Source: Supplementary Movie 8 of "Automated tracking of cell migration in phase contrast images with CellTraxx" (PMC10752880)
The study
The authors present CellTraxx, a program that finds and follows unlabelled cells in phase contrast time-lapse series, and test it on several cell lines and migration assays.

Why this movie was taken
It is one of a set of cell lines with different shapes and speeds used to test the program. It shows HT1080 cells (human fibrosarcoma line), with no treatment mentioned, seeded sparsely in a 96-well plate for random single-cell migration. Single panel, phase contrast, 10X objective, Incucyte S3; one image every 10 min for 10 h (61 frames, no clock printed). There is no fluorescence: the colours are added by the software. Each coloured dot marks the computed centre of a cell, based on the dark grey levels of its nucleus, and the line behind it is the path so far. Colours only tell tracks apart. Only tracks that meet the minimum length and whose cell is still present are drawn, so a cell may have no dot. The thin rectangle is probably the border of the analysed area. Scale bar 100 µm.

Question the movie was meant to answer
How do these cells move over 10 h, and how well do the software's dots and lines follow them?

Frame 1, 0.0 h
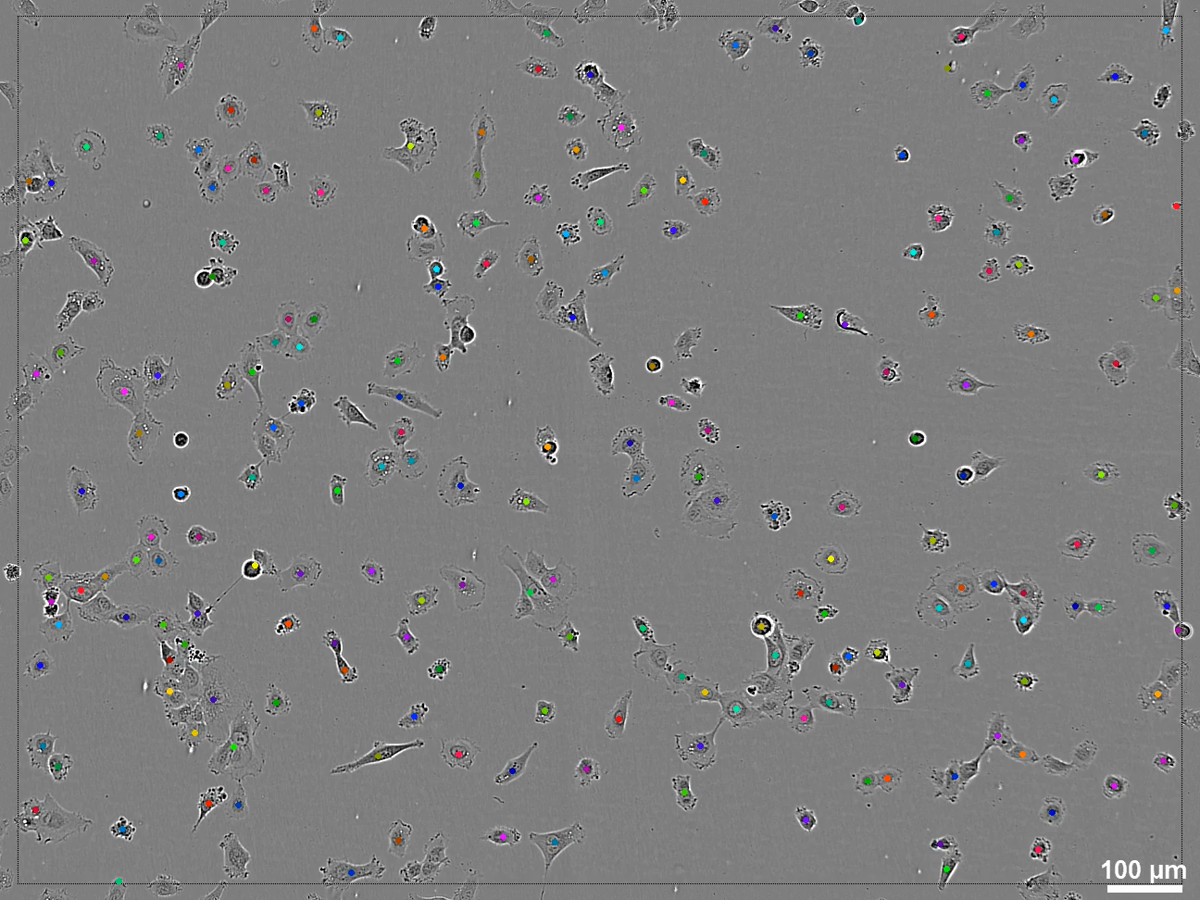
HT1080 fibrosarcoma cells crawl individually on the plastic floor of the well. In other work, these cells, driven by an activated N-RAS, move in a mesenchymal fashion: actin polymerisation pushes out a lamellipodium, integrins anchor it, and myosin II contraction pulls the nucleus and rear forward. With no gradient or wound described, each cell should set its own front, so the experiment probes how fast cells move, how long they hold a direction, and what contact or division does to their paths.

At the start, most cells are already attached and spread, many with ragged margins that suggest ruffles or small blebs around much of the edge and no single front. Others are polarised, drawn into spindles or teardrops with tapering tails. A minority are round and phase-bright because they are thick and weakly spread; they could be mitotic, loosely attached or dying, and one frame cannot separate these. One round cell keeps a thin process, probably a retraction fibre, reaching a neighbour. Small clusters could be recent daughters or chance contacts.

Most dots sit over nuclei, but some cells lack one, and where a round cell abuts a flat one the dot can fall between them. No paths exist yet, so motility is still unmeasured.

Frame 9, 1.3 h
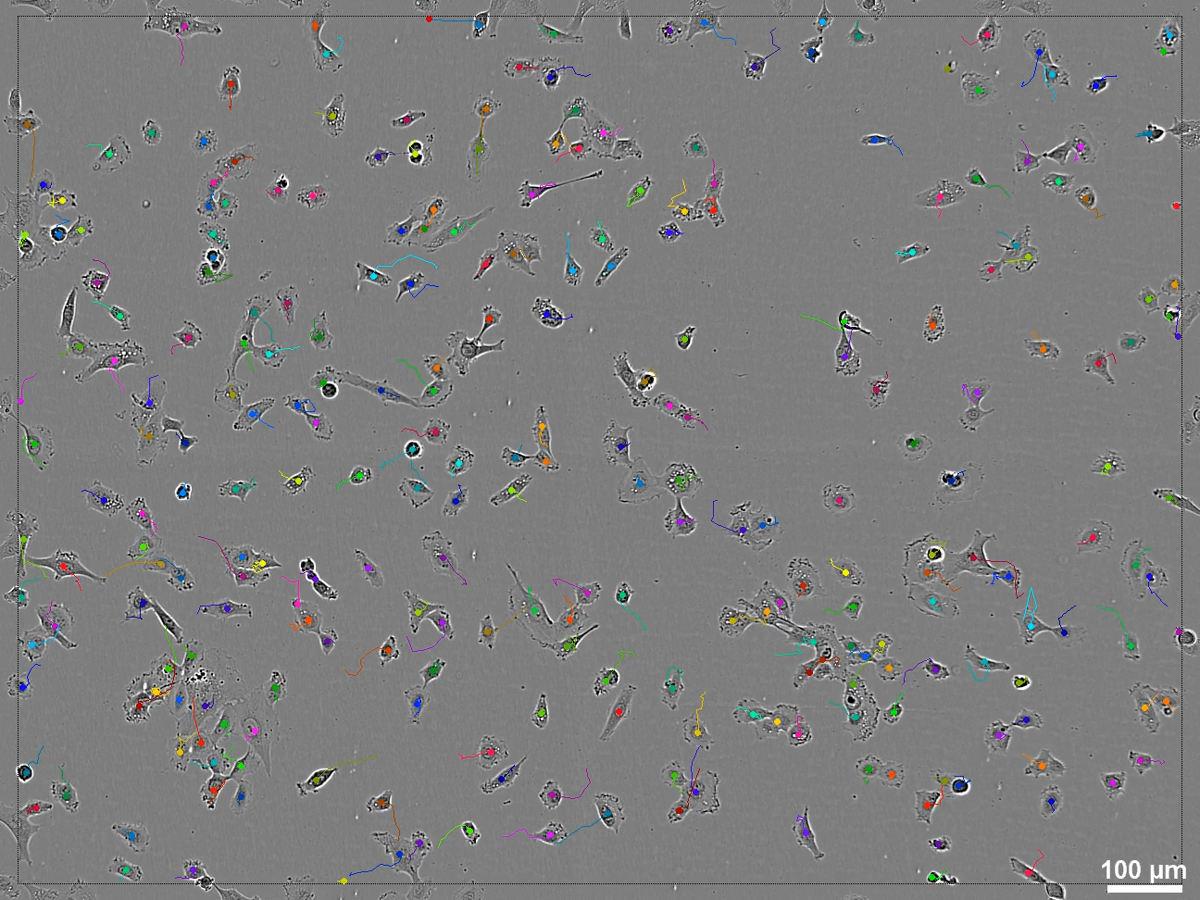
The cells are now migrating and cycling independently. Their short, often bent paths point in all directions, as expected without a shared cue. The fastest cells average roughly 1 µm/min, while others barely shift, so persistence differs strongly between neighbours. Some have a broad front and a long trailing process, consistent with protrusion outrunning release of rear adhesions.

Several round cells prove to be mitotic. The one with the thin process splits within about 15 min, and its apparent daughters are flat and elongated by 0.5 h, which supports a retraction fibre. Another stays round until 0.5 h, appears as a pair by 0.7 h, and has spreading daughters by 1.3 h. Adhesions are probably rebuilding quickly as the cortex relaxes after cytokinesis. A migrating cell has meanwhile rounded up, perhaps to divide. One nearby round cell has neither divided nor spread, so its state remains unclear.

Most dots follow their nuclei, but a few at the border sit on no visible cell, so their long straight segments probably do not represent migration.

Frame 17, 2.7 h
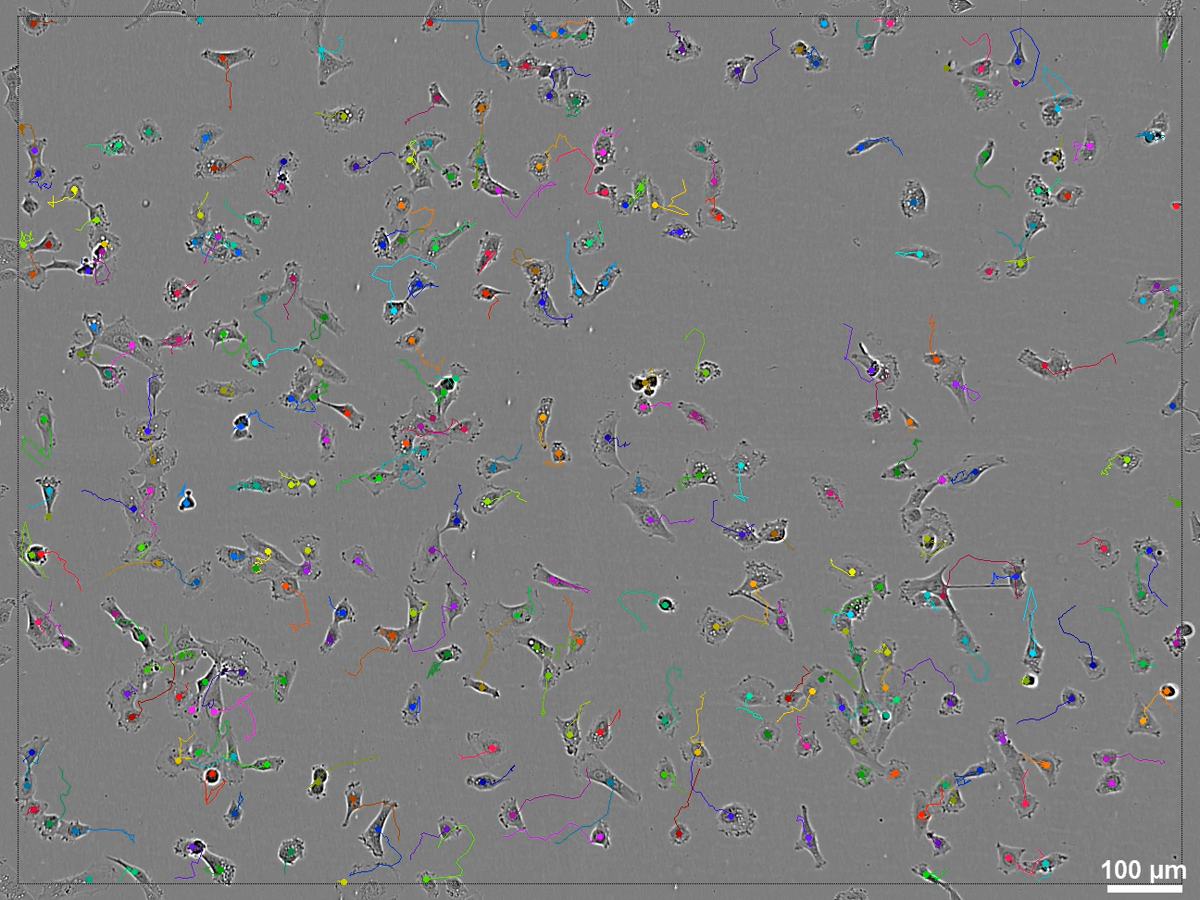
HT1080 cells keep switching between crawling and division, and mitosis is the main thing that interrupts their paths. One spread cell in the left half rounds up between 1.5 and 1.8 h, stays round until at least 2.2 h, is a pair by 2.5 h and has two flattening daughters by 2.7 h. An elongated neighbour rounds and divides on a similar schedule, and the migrating cell noted earlier as rounding splits by 1.8 h, so it was indeed mitotic. Integrin adhesions are probably dismantled for rounding, then rebuilt as the daughters spread.

Between divisions, paths lengthen but bend, and one nearly loops back, so persistence is limited. In the right half, one cell's body moves away from a neighbour, drawing a thick arm out into a straight thread of roughly 90 µm, probably a taut trailing process.

A flat cell that had crawled up against a small bright body rounds by 1.5 h and splits with strong blebbing at about 2.3 h. The unspread trio at 2.7 h is therefore probably its two daughters beside the bright body, not one cell dividing three ways.

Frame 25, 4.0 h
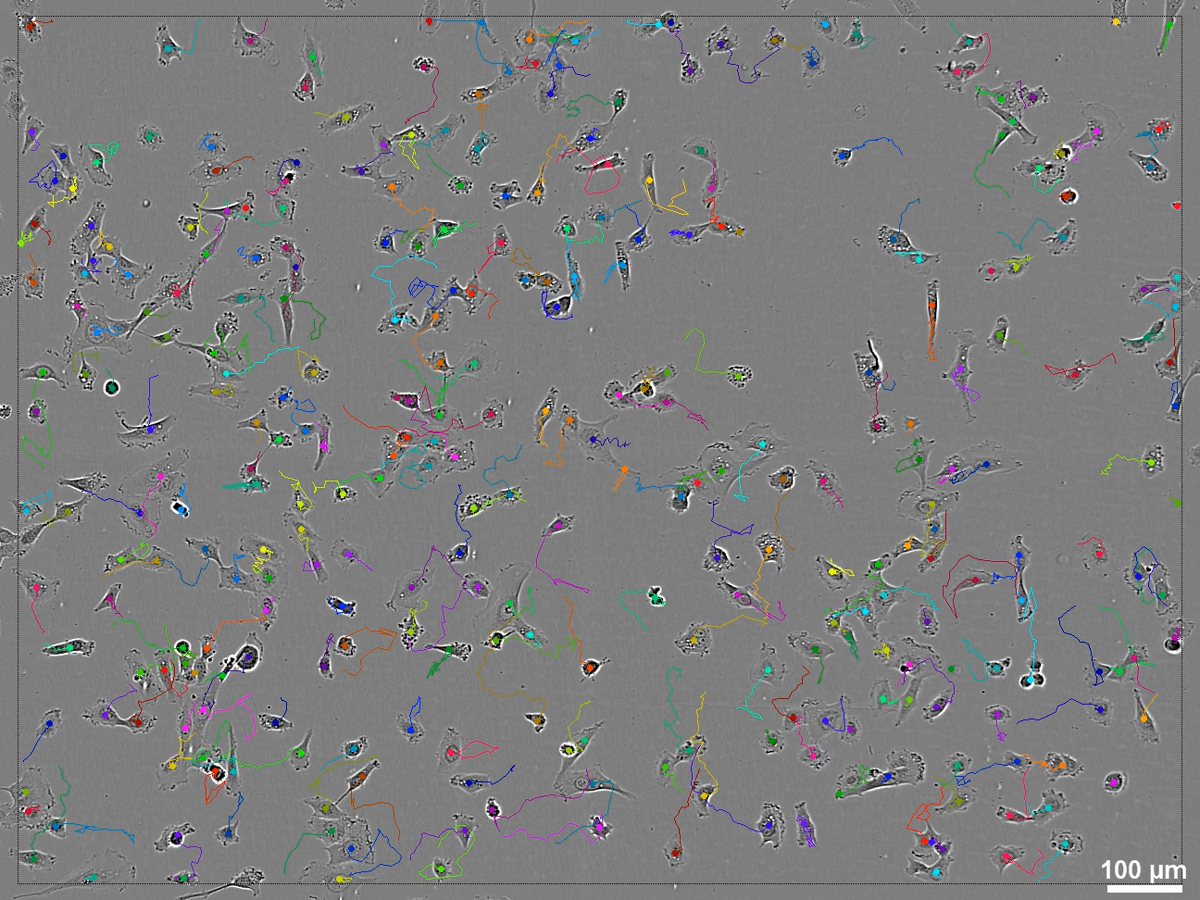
The cells keep entering and leaving mitosis asynchronously, but time spent rounded varies widely. One spread cell in the lower left rounds by 3.3 h, is a pair by 3.8 h and is separating at 4.0 h, whereas a small lone cell near the centre stays round from 2.7 h until at least 3.8 h and only then looks two-lobed. It blebs until about 3.2 h before becoming smoothly round, so part of that time may be poor adhesion before mitosis; slow chromosome alignment is the other possibility, and chromosomes are invisible here.

The rounded trio has begun to spread, with flat cells around one still-bright body. This argues against death of the whole group and fits two ordinary daughters respreading beside an older rounded cell. In contrast, a small lobed cell at the left never spreads and may be dying or poorly attached.

Among crawling cells, one at the right stretches into a spindle as its nucleus backtracks about 70 µm along its own path, probably because the old rear became the new front. The long thread is gone by 3.0 h, before its cell puts out a new front and crawls back toward the neighbour, so renewed protrusion rather than elastic recoil probably brings it back.

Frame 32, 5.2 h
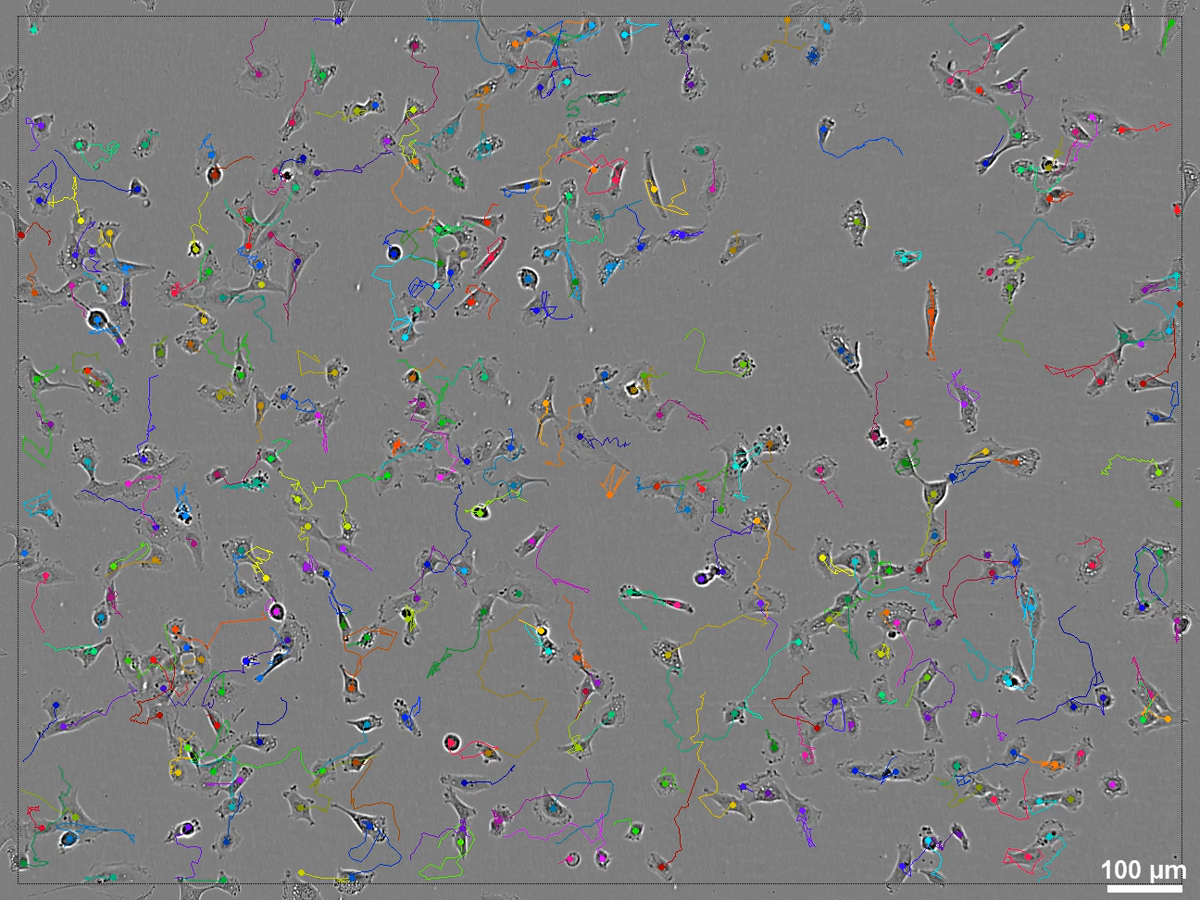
Delayed division in the lone central cell still succeeds: its two lobes become daughters that elongate in opposite directions by 5.2 h, remaining nearly end to end. This shows that the long rounding was not a permanent arrest, though its cause remains unknown. A quicker neighbour rounds by 4.2 h, is a pair by 4.7 h and is respreading by 5.2 h. New cells enter the cycle too; one in the lower left, flat until 4.8 h after a looping path, is round by 5.0 h. A large round cell there is cleft into two lobes at 4.2 h and becomes two flat cells with separate nuclei by 4.5 h, which part by 4.8 h, so it divided while still pressed against a spindle-shaped neighbour. The dot that had followed that neighbour jumps to one daughter, so crowded divisions can swap tracks.

Among crawling cells, one right of centre now has a broad, ragged body and a straight tail, probably because rear adhesions release slowly. A nearby spindle barely advances, so elongation alone does not ensure migration. The lobed cell at the left still has not spread, and its jagged track is largely jitter. Another zigzag lies where no cell is visible.

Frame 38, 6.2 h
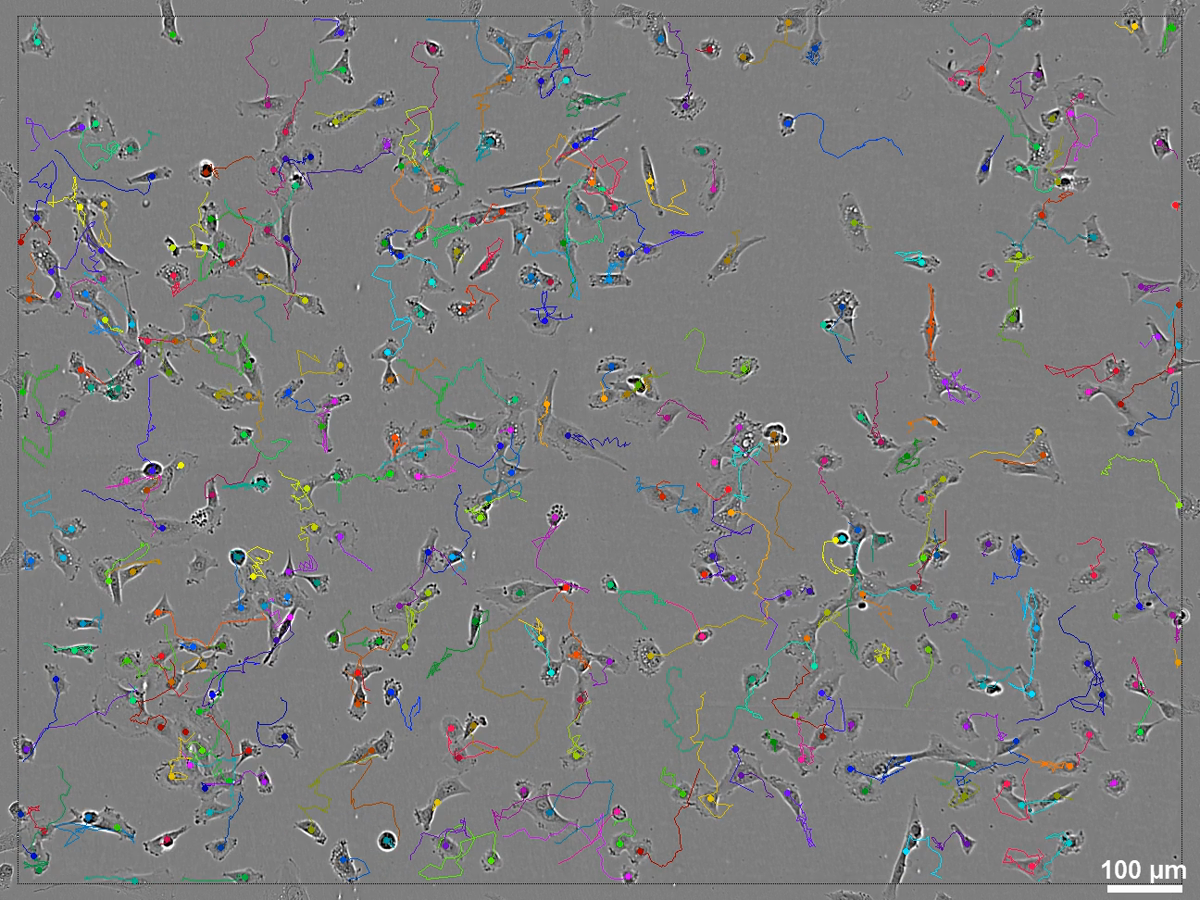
HT1080 cells keep cycling through detachment, division and respreading, and rounding can be very fast. A spread cell at the left, with a long straight path behind it, is still flat at 5.8 h but round at 6.0 h, leaving a dark curved process. This process is thick and has already swung and shortened by 6.2 h, unlike a taut, anchored retraction fibre. In other work oncogenic Ras makes rounding cells sever such fibres (PMC7614879), so a process with a free end would be plausible in this N-RAS-mutant line. A thin flat apron stays outlined beside it, either old footprint or an overlapping neighbour, and a stray dot there marks no visible nucleus. A large round cell farther up is a pair by 5.5 h and has flat daughters by 5.8 h, while a round cell nearer the top stays bright all hour, so its state is unresolved.

Among crawling cells, the ragged one right of centre advances about 55 µm and its tail is no longer evident, supporting delayed rear release. An isolated cell at upper right covers a similar distance along a smooth arc, so some cells do hold direction without a cue. The lobed cell at the left remains unspread and granular, making death more likely, and loses its track by 6.0 h.

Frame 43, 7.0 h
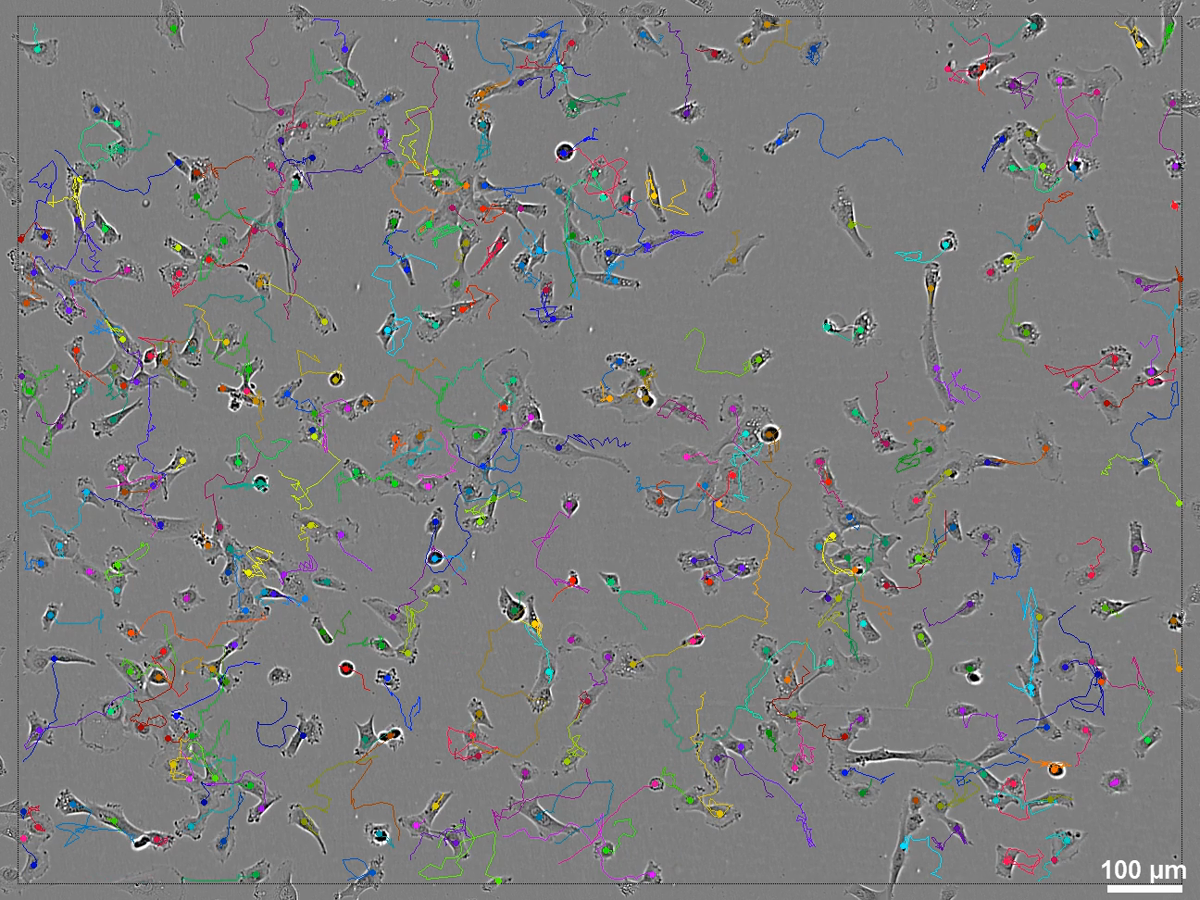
Mitosis again explains most of the abrupt rounding, and its timing differs between neighbours. The left-hand cell that rounded at 6.0 h is a pair by 6.5 h and has flat daughters by 6.7 h. One daughter spreads over the thin apron by 6.8 h, while the dark process still lies beside it as a separate strand at 7.0 h. The daughter may be reusing old footholds, but it does not simply follow the process. Right of centre, another cell rounds by 6.3 h, divides by 6.7 h and has elongated daughters by 7.0 h. By contrast, a spindle in the upper centre rounds by about 6.5 h and remains undivided. Three other spread cells are round by 7.0 h, probably new mitotic entries.

The unresolved round cell near the top is flattening without a clear division, arguing against death.

Among crawling cells, a granular one at lower right draws out a straight process well over 100 µm long, probably held by persistent adhesion. Its tip overlaps a second cell whose nucleus is visible there, so the whole strand, about 200 µm, is two cells end to end. The arc-following cell at upper right turns and covers only about 30 µm net, so its persistence was temporary. The formerly stray left-hand dot now marks a spread cell, so its path may join unrelated positions.

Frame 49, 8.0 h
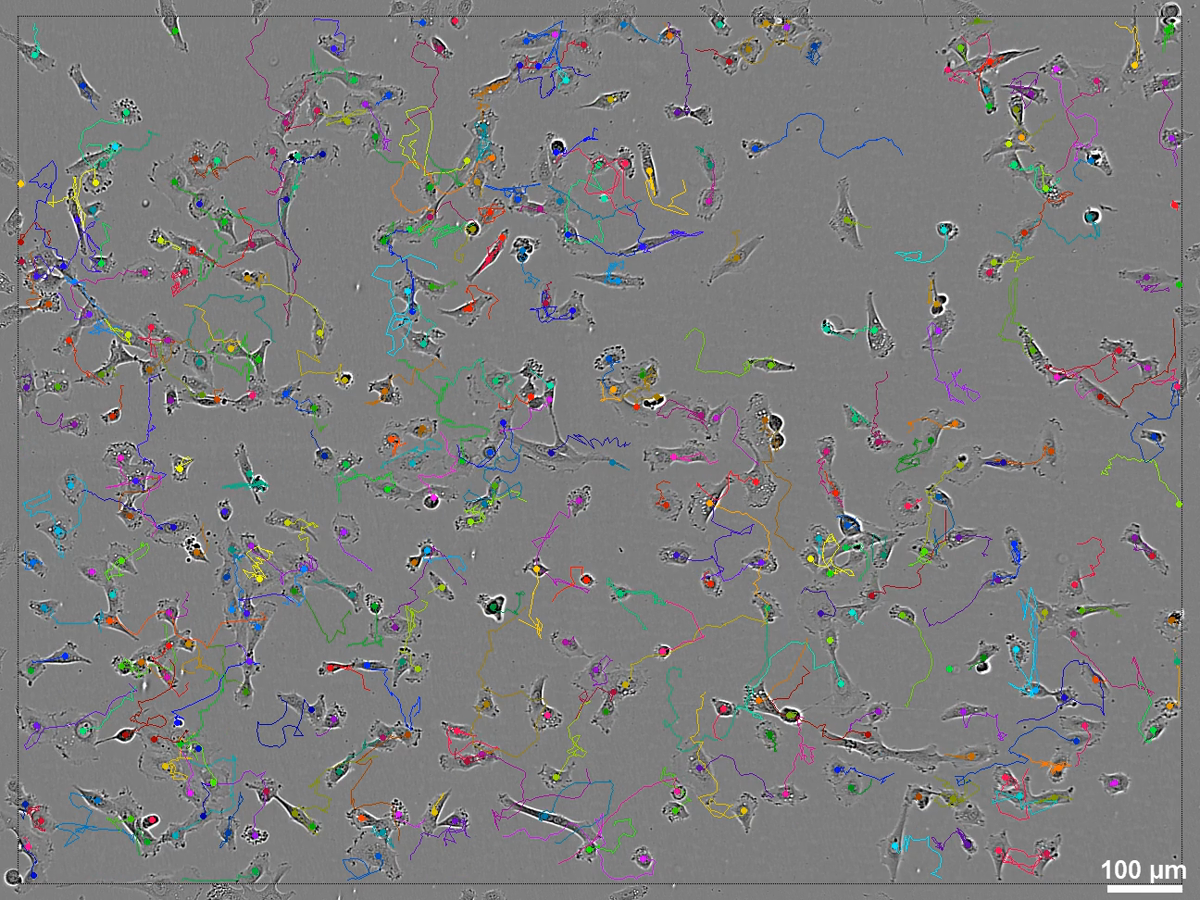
The cells leave mitosis at very different rates, so respreading as well as rounding interrupts migration. In the lower left, a round cell is dumbbell-shaped by 7.3 h and its daughters are already elongated end to end by 7.5 h. In contrast, the round cell right of centre is a pair by 7.2 h, yet both daughters remain bright and poorly spread at 8.0 h; slower rebuilding of adhesions could explain this. The rounded spindle in the upper centre is still undivided at 8.0 h, about 1.5 h after rounding, so either a slow mitosis or a non-mitotic rounding is possible.

Crawling cells also enter division. One near the top rounds by 7.3 h and becomes two spreading bodies by 8.0 h. A long spindle at the right rounds by about 7.3 h, losing its process, and looks two-lobed at 8.0 h.

A round cell left of centre instead becomes smaller and lobed after 7.3 h without clear daughters, so its fate is open. The granular cell and its neighbour at lower right remain stretched end to end over about 200 µm, consistent with persistent adhesions. Some border dots still mark no visible cell, so path length alone can mislead.

